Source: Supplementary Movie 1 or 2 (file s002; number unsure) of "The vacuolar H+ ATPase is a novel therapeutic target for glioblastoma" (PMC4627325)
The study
The authors examine the V-ATPase proton pump, in particular its subunit G1 (gene ATP6V1G1), in human gliomas and in primary cultures from glioblastoma patients, using gene knockdown and a pump inhibitor.

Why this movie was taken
Primary glioblastoma cells, plated as a monolayer in medium that permits stem cell growth, were transfected with a control or an ATP6V1G1-directed siRNA or esiRNA, or left untreated, then filmed to follow neurosphere (floating cell cluster) formation. Which treatment this file shows is not stated. Single panel, transmitted light, greyscale; no fluorescent marker, no printed clock or scale bar. The methods give one image every 2 h over 72 h; the file has 33 frames, so it may not cover the whole period.

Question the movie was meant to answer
How do the cells and any clusters change over time under this treatment, and do neurospheres form?

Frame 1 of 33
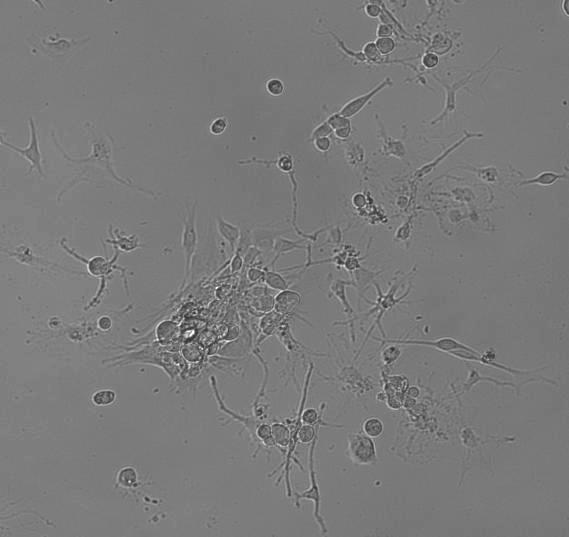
Glioblastoma cells from a patient's tumour are growing here as a sparse, mixed population, in medium that lets stem-like cells persist. In other glioma cultures, such cells divide, stay attached to one another and loosen from the substrate, building floating neurospheres, while more differentiated cells spread and stay attached. The V-ATPase pumps protons into endosomes and lysosomes, and subunit G1 belongs to the peripheral stalk that holds the pump together while it turns. Losing G1 could disturb lysosomal degradation, receptor trafficking and nutrient signalling, so the experiment asks whether sphere growth needs it. This file's treatment is unknown.

At the start, both tendencies are present. Many cells are firmly attached, flattened or spindle-shaped, with long branched processes resembling those of glial cells. Rounded cells sit singly or in short chains and small groups, and could be weakly attached, preparing to divide or unhealthy. Near the centre, cells have piled into one irregular mound, but spread cells and processes still anchor its edges, so it is an attached aggregate rather than a free sphere. Several cells look granular or fragmented into small vesicles, probably stressed or dying, perhaps from transfection or plating; one frame cannot tell whether the mound is assembling or spreading out.

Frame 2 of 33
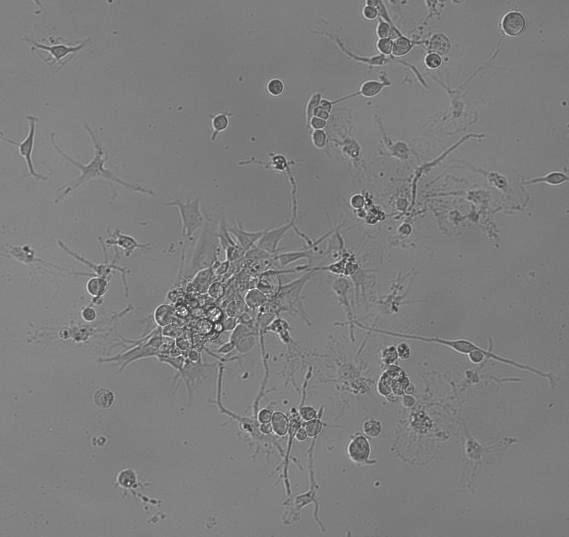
Over about two hours, the culture remodels in both directions at once, with attached cells reshaping their processes while a few groups tighten. Along the mound's upper edge, cells flatten into broad, angular sheets, so actin-driven spreading and adhesion still anchor it. Its core holds more distinct rounded cells, but it is not lifting off as a sphere. The small cluster to its lower right has drawn into a smoother, more compact ball, as cells do when their contacts with each other pull harder than their grip on the substrate. That is probably aggregation, since two hours is too short for proliferation to build a sphere.

Single cells diverge too: one round cell near the top sends out short processes, so roundness there did not mean death. A branched cell right of the mound, by contrast, shrinks to beaded remnants, and a smooth round cell at lower left turns pale and granular, both probably dying. Neither change identifies the treatment.

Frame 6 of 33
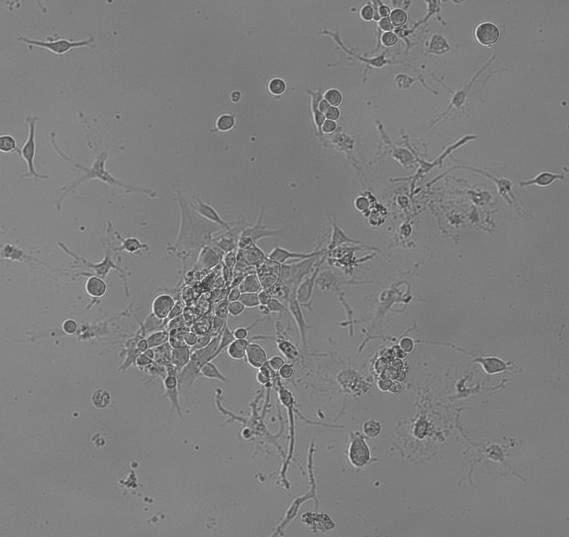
The culture grows its clusters mainly by gathering cells together while the mound keeps its grip on the substrate. Over about eight hours, the chain of rounded cells below the mound moves up step by step until its top cells meet the mound's lower edge. A long process already linked them, so the chain was probably hauled along by contracting, adherent neighbours, or crawled over them. Within the mound, cells on the right side press into a polygonal, tightly joined patch, which suggests stronger cell-cell adhesion, but spread cells still leave its margins and no sphere lifts off.

The small cluster to the right did not stay the smooth ball I described: it loosened, then regathered as a lumpy, granular group, so its compaction was not steady. One isolated round cell at upper left appears to stretch into a spindle, then rounds up again, so attachment is reversible. Death continues alongside, as the granular cell at lower left collapses into fragments.

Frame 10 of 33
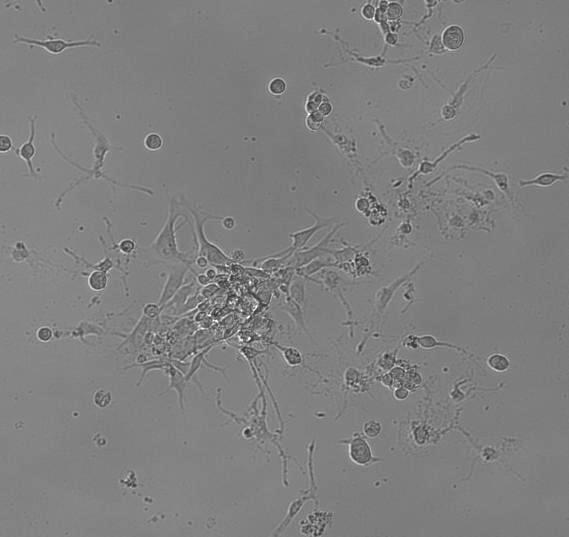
The mound recruits its neighbours and heaps up its core while cells at its margins respread, so cell-cell cohesion gains on substrate adhesion without overcoming it. The rounded chain joins its lower edge within about four hours. The spindle cell beneath the chain slides its body into the mound while its long process stays behind, still tethered below, which looks like active migration or traction along that process. The core then bunches into a dense heap of rounded cells and stays piled up. Over the last two to four hours, however, fewer round cells protrude from its edge and broad, pointed cells extend from its upper and left margins, probably having crawled out or respread. The two tendencies balance, since the mound covers about the same ground throughout those four hours. The polygonal patch I described was a passing arrangement, not evidence of lasting adhesion.

Elsewhere, a small chain above regathers into a tight knot, while a cell at lower right withdraws its process and stays round for several frames, which favours loosened attachment over ordinary mitosis. No cluster has visibly become a free sphere.

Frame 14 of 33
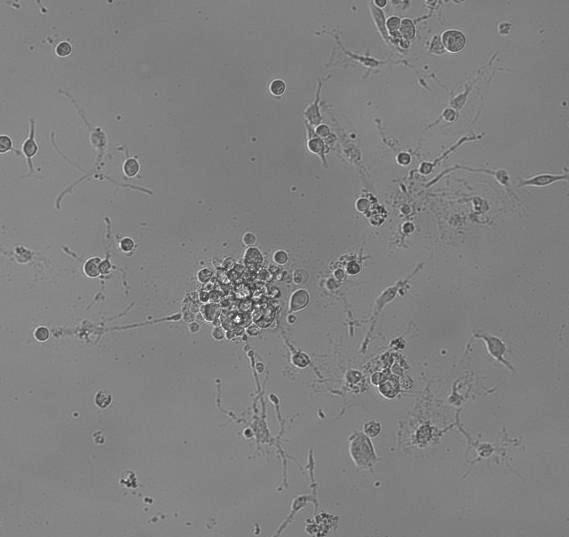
Cohesion and contraction within the mound now overcome its grip on the substrate, and the attached aggregate becomes a sphere-like cluster. For about four hours its core bunches further while spread cells still fan outward. Within the next two hours nearly all of those cells vanish from the margins and the mound's footprint roughly halves as the mass becomes a compact ball, so the spread cells were probably drawn in. Failing adhesions under actomyosin tension would explain so abrupt a collapse; proliferation would not.

The upper-right bridge then breaks and the ball shifts upward. A thin process still runs left and a beaded strand below, so it is nearly free but still tethered. Its outline already loosens in these last two hours, with round cells protruding or lying beside it, perhaps through weak cohesion or stress.

A general loss of adhesion is unlikely: the small knot above respreads and a round cell at right flattens, though the upper-left spindle cell rounds up. The treatment remains unidentified.

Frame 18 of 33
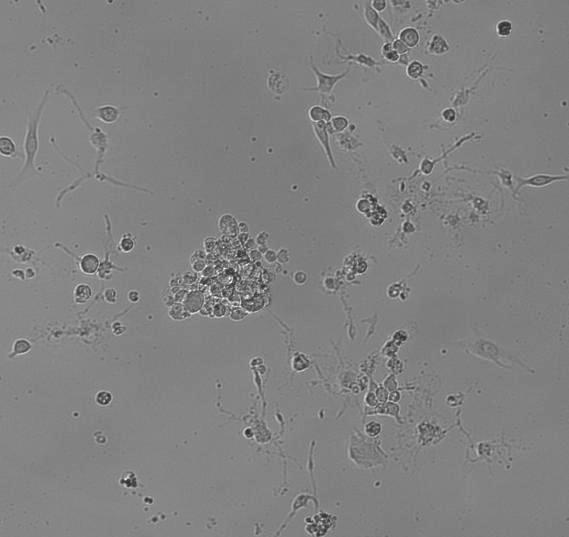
The cluster is losing its anchors to the substrate, but its surface is loosening rather than maturing into a tight sphere. The teardrop cell beside it disappears within two hours, probably drawn in, and the left process shortens to a stub and is gone by about four. Below, a cell tapers out of the cluster and reconnects with the old strand; the link is taut, then thick, then lost in the last two hours, probably through failed adhesion or retraction. A thin beaded process still runs toward the granular cell at lower right, so the cluster is not clearly free.

Meanwhile, its rounded cells bulge into a lobed, grape-like mass, and a handful of small round bodies come to lie free around it, probably shed and soon granular. The compact ball was therefore transient. Lower contraction or weak cell-cell adhesion could explain this; proliferation cannot be separated from rearrangement.

The lower-right cluster opens into a chain and respreads, and upper-left cells flatten, so many cells retain adhesion. A round cell above the mound turns pale and granular within two hours, and the spindle cell at right rounds into granular pieces, both probably dying.

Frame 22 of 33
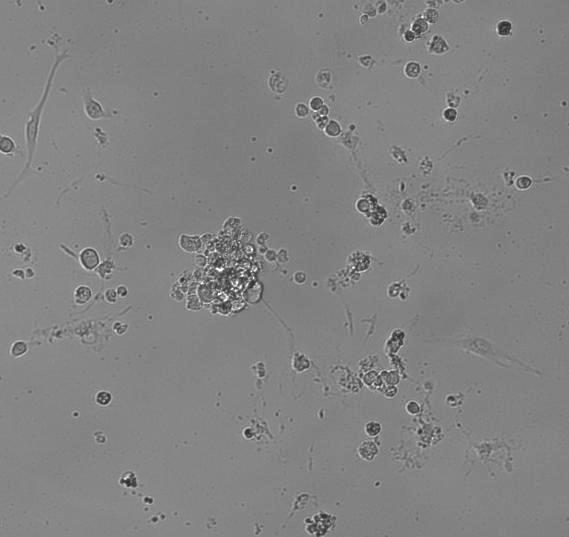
Detachment and probable cell death now spread through the attached population, so the culture is losing cells rather than building neurospheres. The broad flat cell beneath the lower-right cluster rounds up within two hours and turns granular over the next two. The star-shaped cell above the mound retracts more slowly, ending as a pale, granular remnant, and the branched upper-left cell abruptly fragments, leaving its processes behind. Rounding followed by granularity suggests failed adhesion leading into death, although a dying cell could also detach secondarily. My earlier view that a general loss of adhesion was unlikely is therefore weakened, but the long upper-left spindle and the flat cell at right remain spread.

The main cluster draws its lobes in at first, its footprint shrinking by an eighth or so within about four hours, then holds that size, still lobed. This is modest tightening or cell loss, with no sign of growth. A large smooth swelling appears at its lower-right margin, perhaps a swollen cell or bleb, while the thin process below straightens, probably under tension, and still tethers it. Treatment toxicity or culture stress could explain the losses; the movie cannot separate them.

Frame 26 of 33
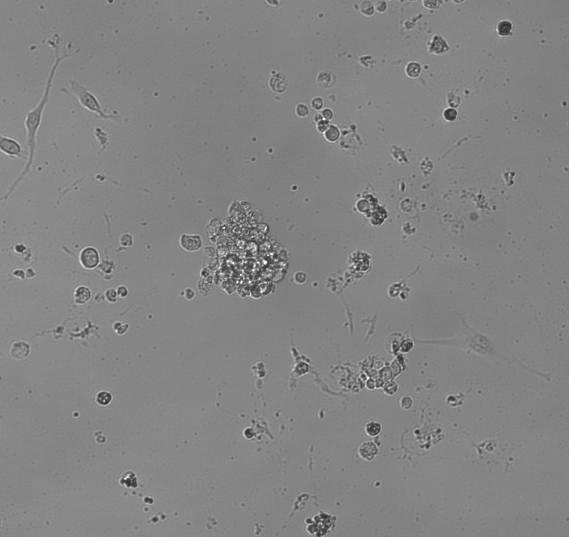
The main cluster shifts and rearranges inside, then loses its last visible anchor, without becoming a compact neurosphere. In the first two hours, while still tethered, its bulk moves toward the tether's side, leaving behind a rounded cell on its left; small cells along its right edge disappear from view, probably swept in or covered. The lower process is taut and thicker by then, so its pull may have helped, but it breaks over the next two hours. The cluster does not drift off once freed. The process's stub stays with the granular cell below and shortens, so that cell probably owned it. That cell later holds short extensions, so granularity alone did not mean death.

Within the cluster, a dense, strongly refracting core separates from a paler, granular upper lobe. A rounded swelling on the core comes and goes, which suggests rolling or rearranging cells rather than growth.

Losses continue: the lower-left round cell stretches, rounds up, then turns pale and granular, and the spread cell at lower right collapses to remnants. Yet two upper-left cells elongate again, so adhesion failure is uneven. Treatment remains unidentified.

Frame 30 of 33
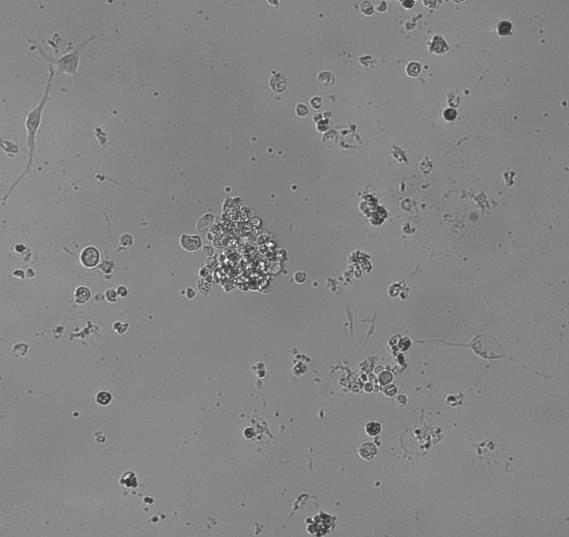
Activity across the culture is dying down: in each two-hour step, about a fifth as much of the field changes as at the start. The main cluster neither rounds up nor grows, and its cells nearly stop rearranging, so its dense core and granular upper lobe hold the same arrangement from frame to frame. With its visible tethers gone it barely shifts, so it probably rests on the substrate or holds through contacts we cannot see. Pale, smooth bulges swell from its upper-left and right margins within about two hours and persist, perhaps swollen cells or blebs, which suggests membrane stress rather than added cells.

The granular cell below the cluster breaks into fragments within two hours and loses its processes, so its extensions were short-lived. A smooth round cell in the upper chain later turns pale and granular. The bipolar cell at right stays spread for about six hours, then abruptly draws into a clear oval body on thin processes, through failing adhesions or swelling before death.

One upper-left cell, however, elongates, crawls to the tip of the long spindle cell and spreads into a broad triangle. Some cells therefore keep working adhesion and actin machinery, so failure is not uniform across the population.

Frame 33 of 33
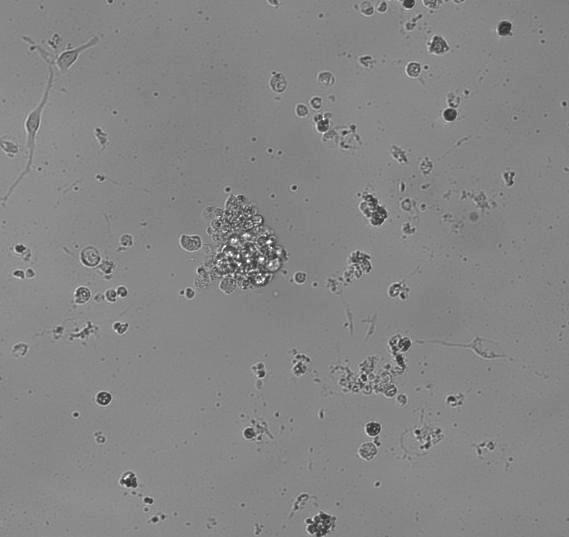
Cells are now probably losing membrane integrity, so the culture ends in attrition rather than neurosphere growth. The round cell left of the cluster stays smooth and sharply outlined for about two hours, then within the next two becomes a wider, pale, granular ghost. Transmitted-light contrast depends on dense cytoplasm, so this fading suggests leakage through a ruptured membrane, as in late apoptosis or necrosis.

The pale swelling on the cluster's upper-left margin turns grainy, fades and shrinks to a ragged remnant, which favours a dying cell over a stable bleb. A new pale body appears at the lower-left margin in the last two hours. The cluster keeps its footprint, lobed outline and dense core, so it persists without growing. The oval cell at right deflates to a small, pointed body, which fits terminal swelling.

At upper left, the triangular cell narrows into a spindle while its long neighbour holds its shape, so a few cells survive with working adhesion. Cells aggregated and pulled free of their visible anchors here, but the cluster did not enlarge and many of its neighbours died. Impaired survival after G1 loss could end this way, and so could a stressed control culture.

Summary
Patient-derived glioblastoma cells balance grip on the substrate, attachment to one another, contraction and survival. At the start they were mostly spread or spindle-shaped, with some rounded cells and one anchored mound. By about 10–14 h (times assume 2 h per frame), the mound had met and taken in a neighbouring chain of cells, while its margins kept respreading. Between about 22 and 24 h it abruptly contracted into a ball, its footprint roughly halving, probably as actomyosin tension overcame adhesion. This was rearrangement rather than demonstrable growth. By about 34 h rounded cells bulged from it as a lobed mass; it then tightened slightly, and its last visible tether broke between about 44 and 46 h. Its footprint stayed nearly constant from about 38 h to the end, as a dense core with a paler, granular upper lobe. Some cells died throughout, but from about 34 h many more of the attached cells rounded, became granular or fragmented. Activity ran down steadily, and by 64 h the cluster was almost motionless amid debris. A few cells, mainly at upper left, still held long processes.

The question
The movie answers this partly. The cells aggregate (frames 1–12), and the aggregate collapses into a compact, sphere-like cluster (frame 13) that soon becomes lobed but persists to the end. So cells can gather and let go of their visible anchors here, the early steps toward a neurosphere, but no growing neurosphere forms over about 64 h and many attached cells are lost. Whether the cluster floats is unclear, since losing visible tethers does not prove detachment. Division and viability inside it cannot be read without markers.

The study's other two films help, although their treatments are also unstated. In one, spindle and flat cells spread outward from the mound and stay attached. In the other, a broad attached mat becomes covered with rounded and granular cells. Neither collapses into a separate ball, and neither loses activity as this one does. Higher G1 expression goes with greater viability and clonogenicity of glioma stem cells, and inhibiting the pump reduces these features (PMC11740391). On that view the sphere-like collapse here would suit a control, while the widespread death would suit loss of G1. One field per condition, plated at different densities, cannot settle which, and transfection toxicity or poor culture conditions remain possible.

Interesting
First, the anchored mound collapsed within about two hours after a day of partly reversible spreading. This could be a threshold where contractility exceeds adhesion; sure of the collapse, unsure of the cause. Traction-force imaging, tagged paxillin and a brief ROCK or myosin inhibitor would test it.

Second, a few upper-left cells kept elongating and moving while most others failed. They could be a resistant subclone, cells that escaped transfection, or chance survivors. Their persistence is clear, its cause a guess. A fluorescent siRNA tracer, single-cell G1 staining and lineage tracking would separate these.

Third, the area that changes in each two-hour step fell from about a quarter of the field at the start to about a twentieth or less in the last hours, while the other two films stayed level. The decline is clear; it could reflect death, or cells held tightly within a quiet cluster. Propidium iodide, a caspase reporter and a mitochondrial-potential dye would distinguish dead cells from quiet ones, and replating the cluster would show whether it can still grow.

